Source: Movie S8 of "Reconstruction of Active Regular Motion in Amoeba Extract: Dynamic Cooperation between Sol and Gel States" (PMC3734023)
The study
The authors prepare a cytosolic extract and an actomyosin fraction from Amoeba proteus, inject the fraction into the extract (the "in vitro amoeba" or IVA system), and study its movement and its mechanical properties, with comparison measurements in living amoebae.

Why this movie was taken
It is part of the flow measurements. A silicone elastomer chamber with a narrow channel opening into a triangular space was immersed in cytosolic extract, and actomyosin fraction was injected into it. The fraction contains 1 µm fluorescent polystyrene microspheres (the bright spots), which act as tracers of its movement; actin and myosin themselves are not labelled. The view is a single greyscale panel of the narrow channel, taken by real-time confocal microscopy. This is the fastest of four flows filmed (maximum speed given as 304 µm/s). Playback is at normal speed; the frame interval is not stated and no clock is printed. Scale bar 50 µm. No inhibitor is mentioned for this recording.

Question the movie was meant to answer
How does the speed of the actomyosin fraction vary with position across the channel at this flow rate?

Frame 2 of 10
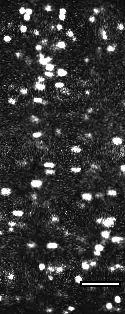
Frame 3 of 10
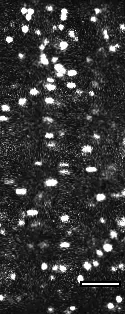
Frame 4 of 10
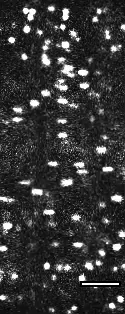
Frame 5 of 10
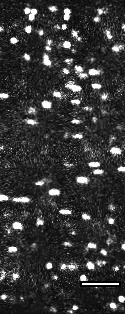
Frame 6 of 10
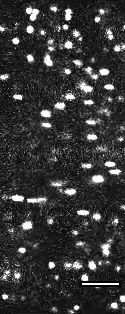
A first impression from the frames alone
A natural cross-channel line of beads stays nearly straight, showing a plug-like band in the core. Seen: four beads at different cross-channel positions lie almost level in frames 2-4, travel roughly 85-95 µm, and by frame 7 are tilted by only about 8-9 µm. The bead nearest the margin moves about 16-17 µm per frame and the innermost about 18-19 µm, a difference of only about 10-15%. Established: in a parabolic profile spanning the visible core, speed would change severalfold less gently over this near-edge stretch, roughly doubling. Inference: most of the strain is taken up just outside this band, so the band behaves as cohesive network or strongly shear-thinned fluid. The notes call the core blunt, but this line is the most direct evidence within one body of material.

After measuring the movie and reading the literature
Four-bead line shears slowly; not a rigid plug
Four tracer beads lined up across part of the fast middle of an amoeba-extract stream stay nearly level as they travel, but the outer three steadily shear past one another, by about as much as several ordinary curved flow profiles allow, so the line does not show a solid-like plug, and the paper already plots this speed profile.

In the fastest of four filmed flows, four tracer beads lie across about 65 µm of one half of the fast central stream. The first reader took their persistence as a nearly straight line as direct evidence of a plug-like core.

What could not be tested comes first. There is no bead-only Newtonian control in what I read, the channel depth and frame interval are not stated, and this is one file of four beads in one movie.

The line is real. Speeds from the margin inward are 11.9, 12.8, 13.9 and 14.0 px per frame, a ratio of 1.17 ± 0.03, with no sign of a swap. But it is not rigid. The innermost bead gains on the outermost in 5 of 5 steps. The line starts tilted backwards by 3.8 µm and ends forwards by 9.6 µm, a net shear of 13.4 µm over 65 µm, or about 0.6 per second with an inferred frame interval. That exceeds the authors' 0.5 per second slipping threshold. The shear is among the outer three beads; the inner two separate in only 2 of 5 steps, so a small unsheared zone is not excluded.

The reader is right that most strain lies at the core's margin: about twenty times more, though from two tracks. The comparison used is wrong: a doubling requires the core edge to be at rest, and it is not. A Newtonian fluid pinned at the chamber walls gives 1.03-1.25 depending on depth, so this line alone cannot identify a network.

How blunt the core is remains undecided. Very flat profiles fit worse, but row bands slightly favour exponent 3-4 and clean tracks favour a parabola. Speed dips near y 141-149 before reaching 15-17 px per frame, the two flanks differ, and the flow accelerates by 7-30% on this side. Row bands separate synthetic plugs from parabolas; with them the ratio is 1.14 here, 1.18 at 82 µm/s and 1.00 at 155 µm/s, the last not confirmed by curve fits.

The paper plots this profile. Figure 4B's red points rise from about 229 to 320 µm/s and drop abruptly outside, with -d² fits and bead paths in Figure S5. Figure S6 draws the fastest core as sol-like, not gel. I judge the line confirmed, the strain concentration supported, the cohesive plug not supported, and the content already in the source.

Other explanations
1. Rigid plug or cohesive unyielded band over all four beads (about 5%). For: band shear about 20 times below edge shear (edge from two tracks). Against: D gains on A in 5 of 5 steps. A small unyielded zone holding only C and D is not excluded, but faster beads lie further inward.

2. Shear-thinned fluid, flatter than a parabola (about 25%). For: row-band fits at exponent 3-4 predict 1.19-1.22, near the measured 1.17. Against: clean tracks prefer exponent 2; the flow is unsteady; bead depth is unknown.

3. Newtonian fluid in a chamber of this shape, tested for this line only. Pinned at walls 157-165 px from centre, wide-depth profiles give 1.22-1.25 and ducts of depth/width 0.25-1 give 1.03-1.22, bracketing 1.17. The reader's 'would roughly double' needs zero speed at the core edge, which is not the case. So the line meets the reader's own refutation test by calculation; no experiment tested it. The sharp margin is not explained by this rival.

4. Swapped identities or noise (under 3%).

5. Acceleration (7-30%) and inward convergence (0.5-0.8 px/frame) can bias the ratio; same-time pairs remove the common acceleration and the shear remains.

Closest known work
PMC3734023 (source, opened): same recording and profile, read as a curved inner flow bounded by slipping planes, sol-like at the fastest flow. What remains new is only the four-bead bookkeeping: local shear of about 0.6 s-1 and C and D not separating.

PMC6478327 (opened in part): Physarum mesoplasmodia; states that profiles are parabolic when viscous forces dominate. Living plasmodium and model; no cross-channel bead line.

PMC4690613 (abstract only): flat streaming profile in Nitella, driven at the boundary.

PMC6473764 (abstract only): modelled shear banding of polymer solutions in a contraction.

The F-actin shear-banding work cited by the source was not found and not read.

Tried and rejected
Automatic tracking gave several mislinks (residual above 1 px) and a band ratio too wide to use (0.90-1.32), so seeded links and row bands were used, checked on synthetic movies. First fits including mislinks favoured a parabola; clean fits disagree by method, so that claim was withdrawn. S7 is flat by the linear row-band ratio (1.00), but its curve fits give 1.08-1.19, so its plateau is not firm. S5 displacements (about 2 px/frame) are too small for a control. Frame difference is steady at 35-37 grey levels, so no repeated frames.

